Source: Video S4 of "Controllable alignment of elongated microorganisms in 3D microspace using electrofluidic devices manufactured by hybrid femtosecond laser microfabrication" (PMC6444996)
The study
The authors use a femtosecond laser to build glass microfluidic chips with metal electrodes inside closed channels, and test how AC electric fields affect swimming Euglena gracilis (strain Z, NIES-47), an elongated single-celled microorganism that swims with a flagellum.

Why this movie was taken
It is the no-field condition for a chip with square-outline electrodes on the top and bottom walls of a channel about 500 µm high. A high-density cell solution is viewed from above through the transparent window in the electrodes, with focus on the channel's middle X-Y plane; z runs along the line of sight. No fluorescent marker is described. Single view, imaging area about 160 × 120 µm; no clock or scale bar in the frames shown, frame interval not given. Unsure: the companion Video S5 has the same view with a field on (20 Vp-p, 0.8 MHz, between top and bottom electrodes), and the two frames checked do not settle which file this is.

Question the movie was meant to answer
How do the cells swim, and in what directions relative to the viewing axis, in this window?

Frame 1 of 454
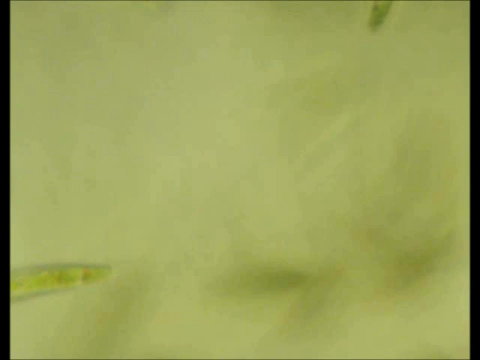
Euglena gracilis swims by beating one long flagellum that emerges from a pocket at its front end. In work on free-swimming cells, this beat pulls the cell forward while the body rolls about its long axis, sweeping the light sensor beside the eyespot around so the cell can steer by light. The body is packed with chloroplasts, whose pigment supplies most of the contrast here, and is wrapped in a flexible pellicle of protein strips that holds the spindle shape. With no field, nothing electrical should favour one heading; an AC field can polarise such an elongated cell and twist its long axis toward the field lines, here probably along the line of sight. Body orientation is therefore the readout: a cell lying across the view shows a spindle, a cell pointing along it a compact disc.

At this moment the cells lie largely across the view. One in-focus cell at the edge shows a tapered, chloroplast-filled body with a pigmented spot near its tip, possibly the eyespot, and another pokes in at the opposite side. Several blurred, elongated shadows are cells above or below the focal plane, pointing in differing directions. No clear end-on discs appear, which fits the field-off condition, but one frame cannot confirm it or show swimming.

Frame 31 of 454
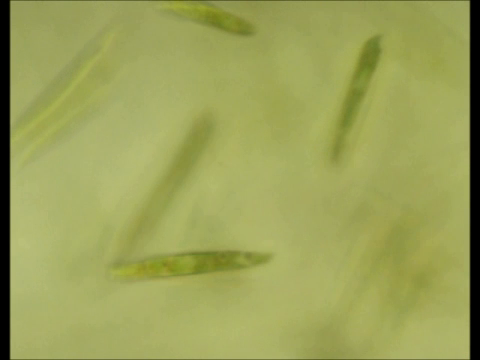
Each Euglena is swimming under its own power, lengthwise along its own heading. The cell that was at the edge has advanced about one body length, roughly 55 µm, tip first at a fairly even pace. Another cell swims down across its path, one enters from the top, and two blurred cells head obliquely upward. Flow would carry neighbours the same way, so these crossing courses point to independent flagellar propulsion, although the flagella are not resolved.

The pigmented spot lies near the leading end, supporting its reading as the eyespot at the cell's front. It and a clear area beside it change in appearance as the cell advances, probably because the body rolls. The pellicle keeps the bodies long and straight, with no obvious squirming.

One blurred cell sharpens while another fades, suggesting some movement in depth. Still, the clear cells lie mostly across the view in different directions, and none is end-on. This strengthens the field-off reading.

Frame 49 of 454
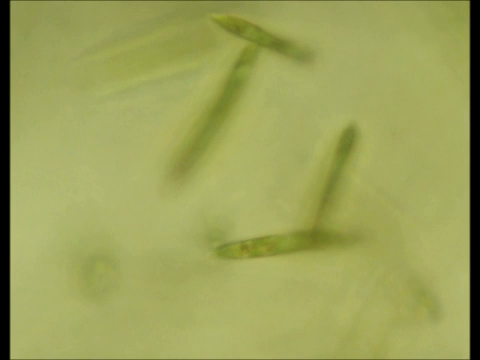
The Euglena keep swimming along separate courses, and their paths now clearly run in depth as well as across the view. The lowest cell advances about 30–35 µm and the one that entered at the top only about 20 µm, but in both the front end blurs while the rear stays sharp, so both are tilted and carrying their noses out of the focal plane. The cell heading obliquely upward does the reverse, sharpening front first as it swims in.

The descending cell swings more upright, then back, and the defocused cell near the top corner turns by roughly 30°, mostly in one short burst. Such swings fit the helical swimming known in Euglena, where an off-axis flagellar beat rolls and wobbles the body, though a single steering turn is possible.

Bodies overlap without visible recoil, so they probably pass at different depths. A compact rounded shape slowly gaining definition may be a cell nearly end-on. One such cell among many headings is expected without a field; collective alignment would involve most of them.

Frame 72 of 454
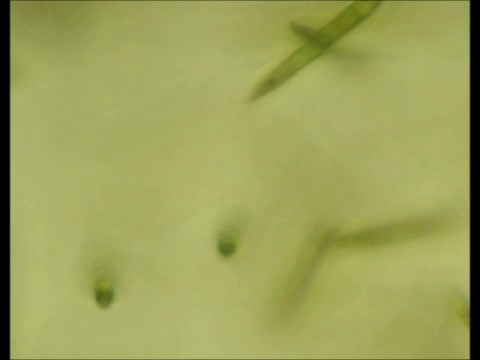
The Euglena still swim independently, and two now travel mainly along the viewing axis. The compact shape suspected before and a second one, just behind the lowest cell, sharpen into small discs while shifting only about 5–8 µm across the view. Each trails a blurred shadow, so these are steeply tilted spindles whose bodies extend out of focus, rather than cells that have rounded up.

The obliquely rising cell turns about 20° early, then holds its course, and comes into focus along nearly its whole length. It therefore lies nearly flat, opposite to what a strong field along the viewing axis should favour. The lowest and descending cells blur as they leave the focal plane, while the upper one continues to dive front first. This range of tilts fits undirected three-dimensional swimming. Two end-on cells among several long ones do not suggest a field: in the companion field-on movie of the same view, nearly every cell is a compact disc.

Dark spots also appear near trailing ends, so a spot alone does not identify the eyespot; swimming direction remains the better guide to the front.

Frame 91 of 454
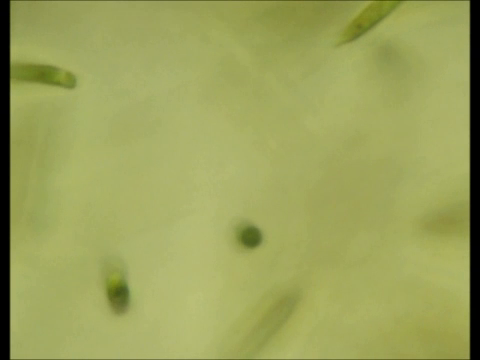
The two steeply tilted Euglena show that cells here can travel along the viewing axis without being held to it. The left one swings: its projected body lengthens, its sharp end sweeps about 40–50° sideways, then it shortens and swings back, while the cell shifts only about 5 µm. This loop probably reflects the off-axis flagellar beat making a rolling body trace a cone, the helical swimming proposed earlier. Its neighbour becomes a darker, broader disc as its shadow shrinks, so it has turned more nearly end-on, probably with its wider, chloroplast-filled middle now crossing the focal plane.

Other cells swim nearly flat. The rising cell has moved about 35 µm, its pointed rear trailing, as expected for Euglena's tapered posterior. A newcomer enters from the left, blunt end first, with a clear patch near its front, possibly around the flagellar pocket, and its front nods as it advances. The upper diving cell has faded to a faint smudge.

Wobbling, end-on and flat cells together argue against strong collective alignment, though weak bias remains possible.

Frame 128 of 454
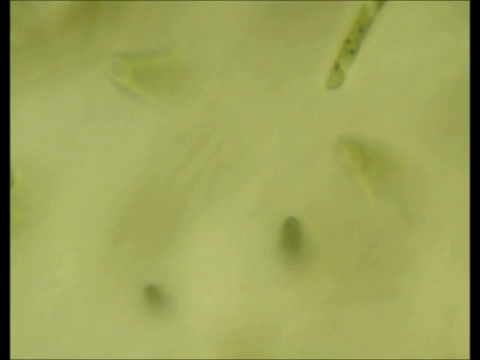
The Euglena's swinging now repeats, which favours continuous rolling over single steering turns. The left tilted cell swings from nearly upright to nearly sideways and back twice, roughly every 19 frames. Its neighbour likewise alternates between compact and elongated, and a new cell descending from the top nods its front at a similar rate. The off-axis flagellar beat probably drives all three.

The neighbour also seems to have passed nose first through the focal plane: its shadow trailed behind it, vanished as it became a round disc, then reappeared ahead. Both tilted cells shift only about 13 µm across the view, then fade. The newcomer from the left blurs front first as its pointed rear advances about 30 µm, so it too dives.

The descending cell stays nearly flat, advancing about 26 µm blunt end first. A dark spot beside a clear patch near its front may be the eyespot; the granules further back cannot be. The two tilted cells lean similarly, but this flat swimmer still argues against strong field alignment.

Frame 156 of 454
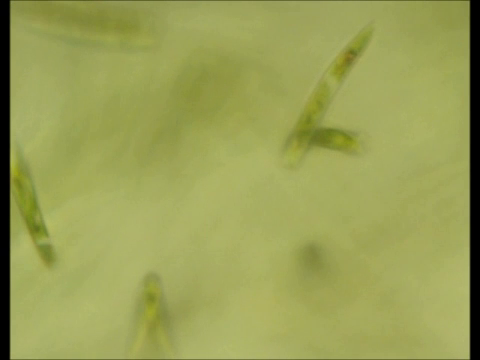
The Euglena now swim mostly lengthwise across the view, yet head down, up, left and right, as independently propelled cells should. The descending cell advances about 31 µm blunt end first and is now seen whole: about 58 µm long, gently curved, with a tapered rear. Its most strongly pigmented body lies near that trailing end, so it is probably not the eyespot, despite its pigment.

A tilted cell swims leftward into focus. Its nose sharpens first while its rear is still a bright blur, and later its rear sharpens too, with the visible body staying only about 20–25 µm long; it is therefore probably crossing the focal plane obliquely rather than levelling. It overlaps the descending cell with neither visibly deflected, so they probably pass at different depths. A third cell glides nearly flat down the left edge, with a pale gap behind its tip, possibly the flagellar pocket region; another rises nose first from below.

The remaining end-on cell keeps swinging, upright to oblique to compact, roughly every 14 frames while drifting out of focus, which supports continuous rolling. Several flat swimmers and one end-on cell further weaken any case for strong field alignment along the viewing axis.

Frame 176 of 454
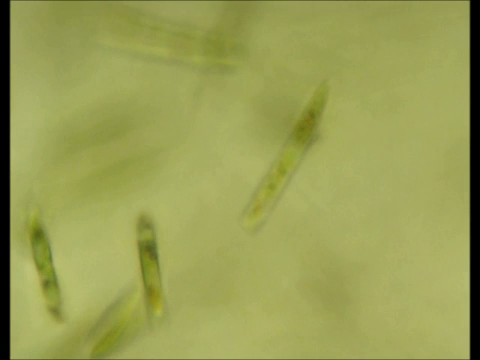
The Euglena are rolling as they swim, and the left-edge cell now shows this directly. As it descends about 19 µm, the pale gap behind its leading tip fades, returns and fades again, roughly every 10–13 frames, while a dark spot just behind the gap shifts from one flank to the other. Rolling would carry an off-centre structure in and out of view this way; slight focus changes could contribute. The cell rising beside it, heading the opposite way, briefly shows a similar gap behind its own leading tip. This strengthens the flagellar-pocket reading. The dark spot itself is a weaker eyespot candidate: it lies about 13 µm behind the tip and looks black rather than carotenoid-tinted, as the Euglena eyespot is (PMC10069888), so it may be an ordinary granule.

The rising cell comes into focus nose first, then along most of its body, so it is levelling. The leftward cell continues its oblique crossing: its blurred front emerges beyond the descending cell while its visible rear shrinks, so it dives past without deflecting it.

The descending cell advances about 26 µm, still nearly flat, and the last end-on cell has faded. Flat cells on opposing headings again argue against strong alignment along the viewing axis.

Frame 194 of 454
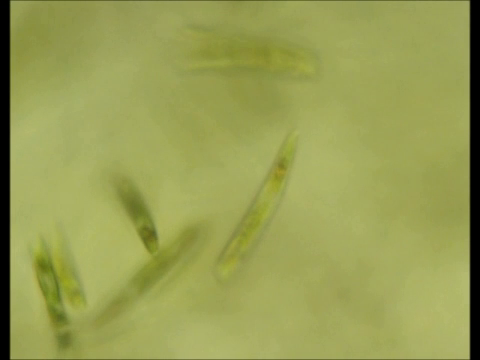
The Euglena still swim independently at different speeds and tilts. The upper cell advances rightward about 28 µm, blunt end first, and sharpens along its length, so it is nearly flat and approaching the focal plane. The descending cell moves about 20 µm and keeps its full 55–58 µm projected length, so it stays level. The left-edge cell manages only about 10 µm; its pale gap shows, fades and returns over roughly 12–15 frames, again fitting rolling.

The rising cell did not settle level. It swings about 20° away from vertical, its front blurs and its tapered rear stays sharp, so it is now carrying its nose out of focus. Helical wobble could do this, but the view does not exclude steering. A blurred cell moves obliquely upward past its rear without visible recoil. Beside the left-edge cell another gains definition with little sideways movement, so probably it is swimming partly in depth.

Flat swimmers on different headings still argue against a strong field along the viewing axis.

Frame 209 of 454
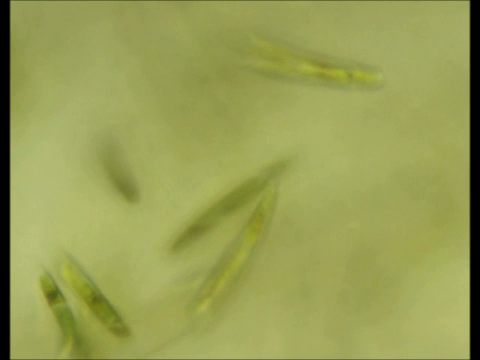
The Euglena keep swimming independently, and speed differs clearly between neighbours. The obliquely rising cell covers about 39 µm, roughly twice the descending cell's 15–19 µm. It passes the descending cell's rear without either recoiling, so they are probably at different depths. Differing flagellar thrust could explain the gap, as could more travel in depth by slower-looking cells, but the descending cell stays nearly flat.

The rising cell with the tapered rear keeps its lean and moves about 19 µm while even its rear, with the dark body near the tip, blurs. Its dive is therefore sustained net travel in depth, not just a brief helical swing.

The cell beside the left-edge swimmer does the opposite. Its front sharpens first, its projected length grows from about 26 to 34 µm, and it swings about 20° away from its neighbour, so it is levelling. The upper cell advances another 23 µm, its front sharper than its rear. Cells levelling, diving and cruising flat at once fit undirected swimming without a strong field along the viewing axis.

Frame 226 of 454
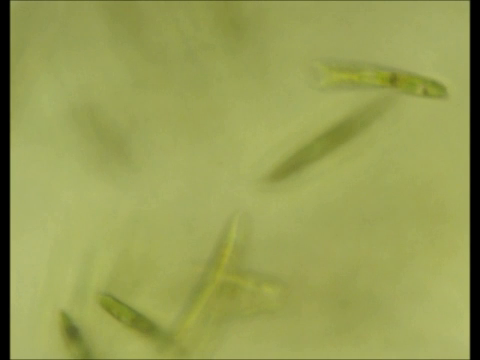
The Euglena are still crossing at separate depths, each under its own thrust. The obliquely rising cell remains the fastest, covering about 42 µm against 18 µm for the descending cell. The rising cell stays a dark shadow while the descending cell narrows to a bright core, probably because its body focuses light like a small lens. The two are therefore probably on opposite sides of the focal plane, which would explain why they passed without recoil. Another faint bright-cored cell slides rightward across the descending cell, also without deflection.

The upper cell advances about 24 µm and its front becomes sharp while its rear stays blurred, so it is entering the plane nose first. A small dark spot now visible about 8 µm behind its tip is a plausible eyespot.

The cell beside the left-edge swimmer swings a further 20° or so toward horizontal, but its front now blurs while its rear is sharp. It is swimming obliquely through the plane, so my earlier "levelling" was incomplete. Headings remain scattered, with no collective turn toward the viewing axis.

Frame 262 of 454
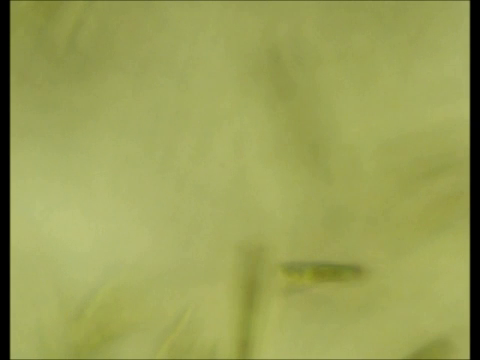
The Euglena keep swimming by independent propulsion, and the rightward cell near the descending one now shows its helical stroke in side view. It advances about 30 µm while its body nods above and below its course roughly every 12 frames, without settling on a new heading, as expected if the off-axis flagellar beat keeps it rolling. Its bright core gives way to a dark-edged, chloroplast-filled body as it nears focus. This supports the reading that bright cores mark cells on one side of the focal plane.

The upper cell sharpens to its tapered rear, so it levels before leaving. The dark spot near its leading tip shifts flank beside a pale patch, strengthening the eyespot reading. The obliquely rising cell, still the fastest, passes beyond it without visible deflection, probably at another depth.

One newcomer rises from below while the descending cell leaves downward and a blurred cell descends above. None is clearly end-on, so nothing suggests collective alignment along the viewing axis.

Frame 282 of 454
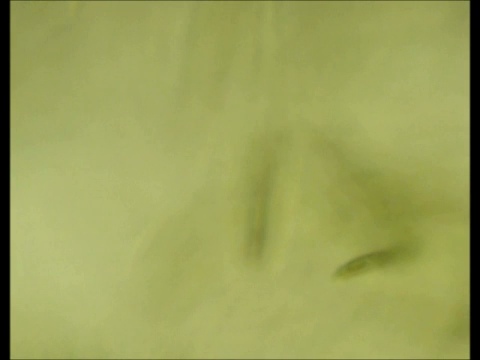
The rightward Euglena is now carrying its nose out of the focal plane while still wobbling along its helical course. It advances about 18 µm, and its front blurs while its tapered rear stays sharp. Its body tilts upward by roughly 15–20°, drops most of the way back, then tilts again about 12 frames later, matching its earlier nodding. Pale and dark patches among the chloroplasts in its rear half rearrange during these swings, as rolling would cause. Its earlier bright core, then sharp body and now blurred front probably record one oblique crossing of the plane.

The newcomer from below covers about 38 µm, roughly twice as far, with a smaller side-to-side sway. It stays long but blurred, so it probably swims nearly flat at another depth. The blurred descending cell leans about 15–20° further from vertical and moves obliquely past the rightward cell's front; wobble or steering could explain that turn. No cell is clearly end-on, so headings still look undirected.

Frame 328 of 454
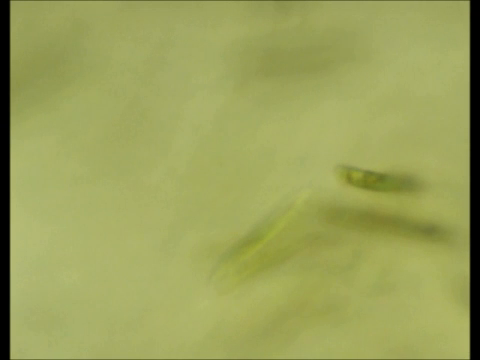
The Euglena keep crossing the focal plane under their own power, and a fast newcomer shows the reverse of the earlier bright-core sequence. It enters from below with its chloroplasts sharply resolved and swims obliquely upward about 65–70 µm in 31 frames. Its body then brightens along its axis and blurs to a bright-cored streak. This supports the lens-like focusing reading: the cell has probably drifted to the side of the plane where its body concentrates light. Its long projection means a shallow tilt.

The earlier rightward cell pitches steeply: within about six frames its visible body swings and shortens from a spindle of over 20 µm to a compact spot near 10 µm. It is probably close to end-on for a moment, at an extreme of its wobble, before a leftward swimmer entering from the side overlaps it and it is lost without visible recoil.

Another leftward cell sharpens nose first over only about 15 µm. Its rear stays blurred and its visible length is about 30 µm, so part of its motion is probably in depth, and its slow look need not mean weak thrust. The overlapping swimmer follows a similar leftward course below it, and the upward swimmer exits at a steady pace. One briefly steep cell among several long ones again argues against strong alignment along the viewing axis.

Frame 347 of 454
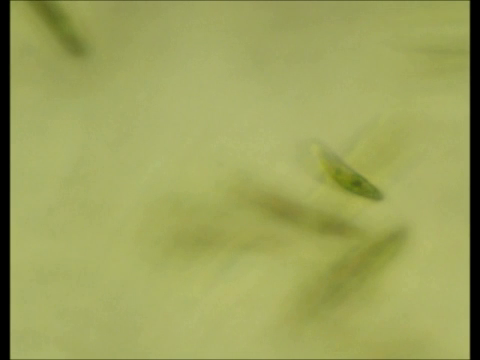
The slow leftward Euglena is swimming obliquely through the focal plane. Its blurred rear sharpens, then its front blurs and pales, while its visible length stays near 30 µm and it shifts only about 11 µm. Much of its travel is therefore probably in depth. The dark rear blur giving way to a bright front again fits the lens-like focusing reading of which side of the plane a cell occupies.

Its body also swings steadily by about 25–30°, and its chloroplast pattern rearranges, as rolling would cause. Part of a helical wobble or steering could explain the swing. The fast bright-cored cell crosses its front during the turn, but the turn starts before they overlap and the fast cell keeps its pace, about 40 µm, so a collision is unlikely.

The second leftward cell advances about 28 µm, still blurred. Newcomers descend from the top and rise from below. No cell is clearly end-on, so headings remain scattered.

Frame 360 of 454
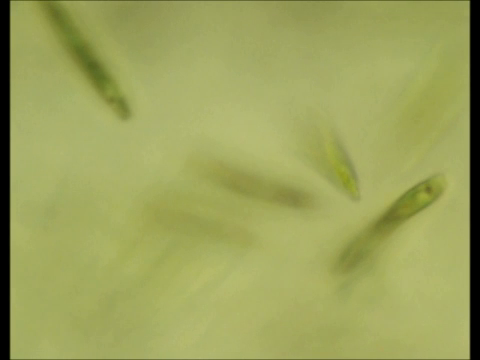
The Euglena rising from below swims into the focal plane nose first and gives the clearest view yet of the cell's front. As it advances about 22 µm, a dark spot appears roughly 8 µm behind the leading tip beside a pale area, then shifts from one flank toward the midline. Rolling would do this to an eyespot beside the flagellar pocket. The descending cell, advancing about 27 µm and sharpening, shows a similar spot and pale patch near its own leading end.

The slow leftward cell swings about another 30° toward upright while moving only 9 µm. Its front blurs further and its rear pales, so it is still diving; wobble or steering could explain the turn.

All three apparently move from the dark-blur side toward the bright-core side. Chance or a gravity or light response could cause that; an AC field would orient bodies without setting travel direction. Their long projections and differing headings still argue against strong alignment.

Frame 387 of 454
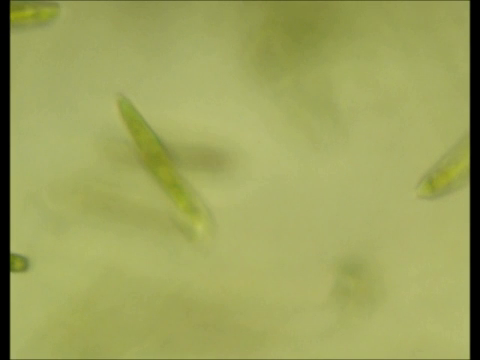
The descending Euglena completes an oblique, nose-first crossing of the focal plane, rolling as it goes. It advances about 49 µm while its long axis swings only a few degrees. Its front sharpens first, then the whole 57 µm body; finally the front blurs and brightens while the tapered rear stays sharp. The small spot about 8 µm behind its tip, beside a clear patch, switches flank within about four frames and then disappears. A roll of roughly half a turn would explain this and strengthens the eyespot reading.

The rising cell advances about 38 µm and follows the same dark-to-bright sequence, so both dives were sustained. The earlier rightward cell crossed the opposite way, however, so a direction shared by all cells is unlikely.

A blurred leftward swimmer passes behind or in front of the descending cell without deflection, while newcomers enter at the left edge. One compact, nearly stationary shape gains definition; it may be an end-on cell, but its identity is unclear. The clear swimmers' long projections still argue against strong field alignment.

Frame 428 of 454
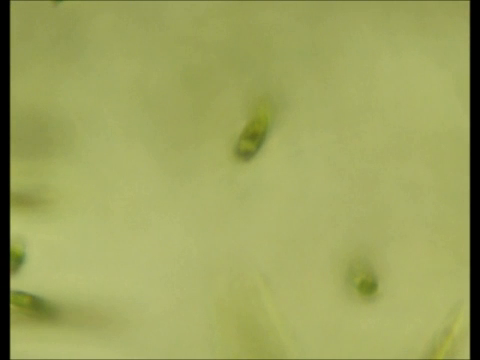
The compact shape, uncertain before, is now clearly a steeply tilted Euglena swimming in helical fashion. It sharpens into a disc about 8 µm wide while staying within a few micrometres sideways, and its blurred body swings from below the disc to above it. The body is probably tracing a cone as the off-axis flagellar beat rolls it.

A second steep cell arrives from above, its front sharpening first. At one moment it looks like a round knob with a blurred tail, then it tilts into a short oblique spindle. Its leading end turns from bright to dark-edged while its rear stays bright, so it is probably crossing opposite to the descending cell. That cell moves on another 60 µm or so at a steady pace, its bright core splitting into two lines as it defocuses further.

A left-edge cell edges in by only about 12 µm while its leading end nods down and back three times, by roughly 20–40°, about every 12 frames, so this too looks like rolling rather than one steering turn. Two blurred cells still swim leftward and a bright-cored one rises from below, so two steep cells among long ones do not amount to collective alignment.

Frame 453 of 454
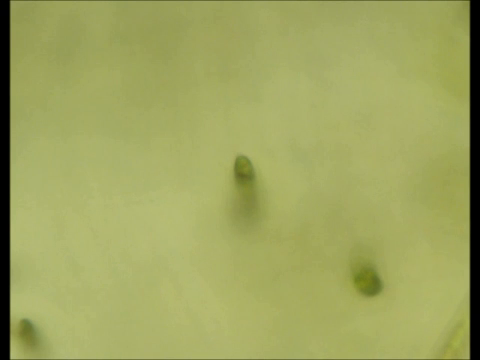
The steep Euglena at lower right now gives a nearly end-on view of the swimming helix. Its disc makes a counterclockwise loop about 4–6 µm across in roughly 25 frames and nearly returns to its start, while its blurred shadow swings around it. An off-axis flagellar beat rolling the cell would trace such a cone. The disc widens from about 8 to 10 µm, so a broader part of the body has probably entered focus through slow axial travel.

The central cell advances about 19 µm and dives front first: its front becomes a dark blur as its bright rear sharpens, confirming a crossing opposite to the earlier descending cell's. Its lean swings away and back roughly every 13 frames, so it rolls faster than its neighbour.

The left-edge cell also steepens, making all three clearest cells oblique or end-on. They lean differently and keep swinging, though, and after the many flat swimmers seen earlier this looks like chance within undirected three-dimensional swimming rather than alignment by a field.

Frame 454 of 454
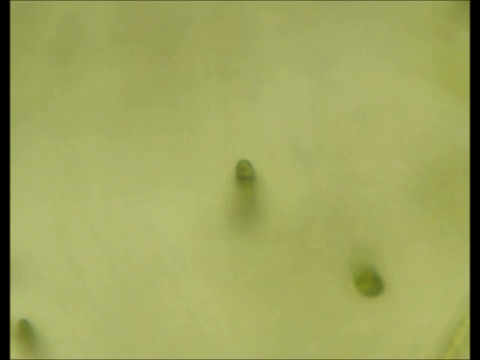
The Euglena change little in this single frame, which continues the motions already under way. The central cell's sharp rear moves about 1.5 µm toward its blurred front, which hardly shifts, so its projection shortens slightly; it is probably still diving front first, perhaps steepening within its wobble. The end-on cell shifts only about 0.5 µm and keeps its disc and trailing shadow. Any change in the left-edge cell is too small to interpret.

The movie ends with its clearest cells steeply tilted, but leaning differently and following earlier swimmers that held long, flat courses on opposing headings. Taken together, it shows cells rolling, wobbling and crossing the focal plane in both directions under their own propulsion. With the field on, the companion movie of the same view shows almost only compact discs and no long spindles in focus. This movie is therefore the field-off condition, with steep cells as part of the natural spread; only a weak bias could still be hidden.

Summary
Each Euglena probably pulls itself forward with a front flagellum, known from other work but not resolved here. In other work, swimming cells follow helical paths and turn once about their long axis per helix turn (PMC8075587); here the wobble shows this while the pellicle keeps the body a long spindle. From frame 1, cells swam lengthwise on separate, crossing courses, as self-propulsion predicts and shared flow does not. In frames 49–128, two steeply tilted cells swung between compact and elongated views, one about every 18 frames and the other about every 13. In frames 156–282, most clear cells swam across the view, some nearly flat and others diving or levelling; pale gaps and dark spots near leading tips came and went, supporting rolling. One cell pitched briefly almost end-on near frame 296. In frames 328–387, cells crossed the focal plane nose first in sustained dives, and spots about 8 µm behind the leading tip, beside a clear patch, are good eyespot candidates. In frames 428–454, steep cells again dominated, one tracing a small loop almost end-on. No cell visibly rounded up, recoiled or stopped, and cells never turned together.

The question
The cells swim forward along helical paths, at many angles to the viewing axis: nearly flat (frames 128–226, 328), oblique (347–387) and nearly end-on (72–128, 428–454). Flat swimmers head up, down, left and right, and cells dive through the focal plane in both directions. The companion movie with the field on settles that this is the field-off case. In it, about 94% of dark bodies measured in or near focus are compact (less than twice as long as wide) and none projects longer than 25 µm; here about 23% are compact and over half exceed 25 µm. Cells here therefore show varied three-dimensional headings and no strong, sustained alignment along the viewing axis. This is not a true angle distribution: few cells are sharp at once, the same cell is counted repeatedly, tilt is inferred from blur and projected length, and end-on cells stay in view longer. A weak bias cannot be excluded.

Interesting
1. Wobble periods differ: roughly 10–14 frames in most cells, including one steep one, but about 18 and 25 in two other steep ones. If this movie shares the companions' rate of about 15 frames per second, worked out from times in their captions, 13 frames is a little under a second. Flagellar beat or drag may vary with cell size, physiological state or heading. The periods in frames are moderately secure, the cause is not. High-speed imaging of flagella and eyespots, with the frame rate known, would test this.

2. Cells that look nearly flat differ about twofold in speed (about 39–42 versus 15–19 µm per 15–17 frames, frames 194–226). Thrust may differ with growth stage or cell cycle, though hidden depth travel could contribute. I am moderately sure of the difference. Three-dimensional tracking with size measurement would separate these.

3. Cells that overlap in the view do not visibly deflect, squirm or round up, even in a dense suspension (frames 49, 156, 209). Most probably pass at different depths, but hydrodynamic or contact responses could simply be weak. I am fairly sure of the lack of deflection, unsure why. Holographic tracking, or a channel only slightly deeper than a cell, would reveal true encounters.

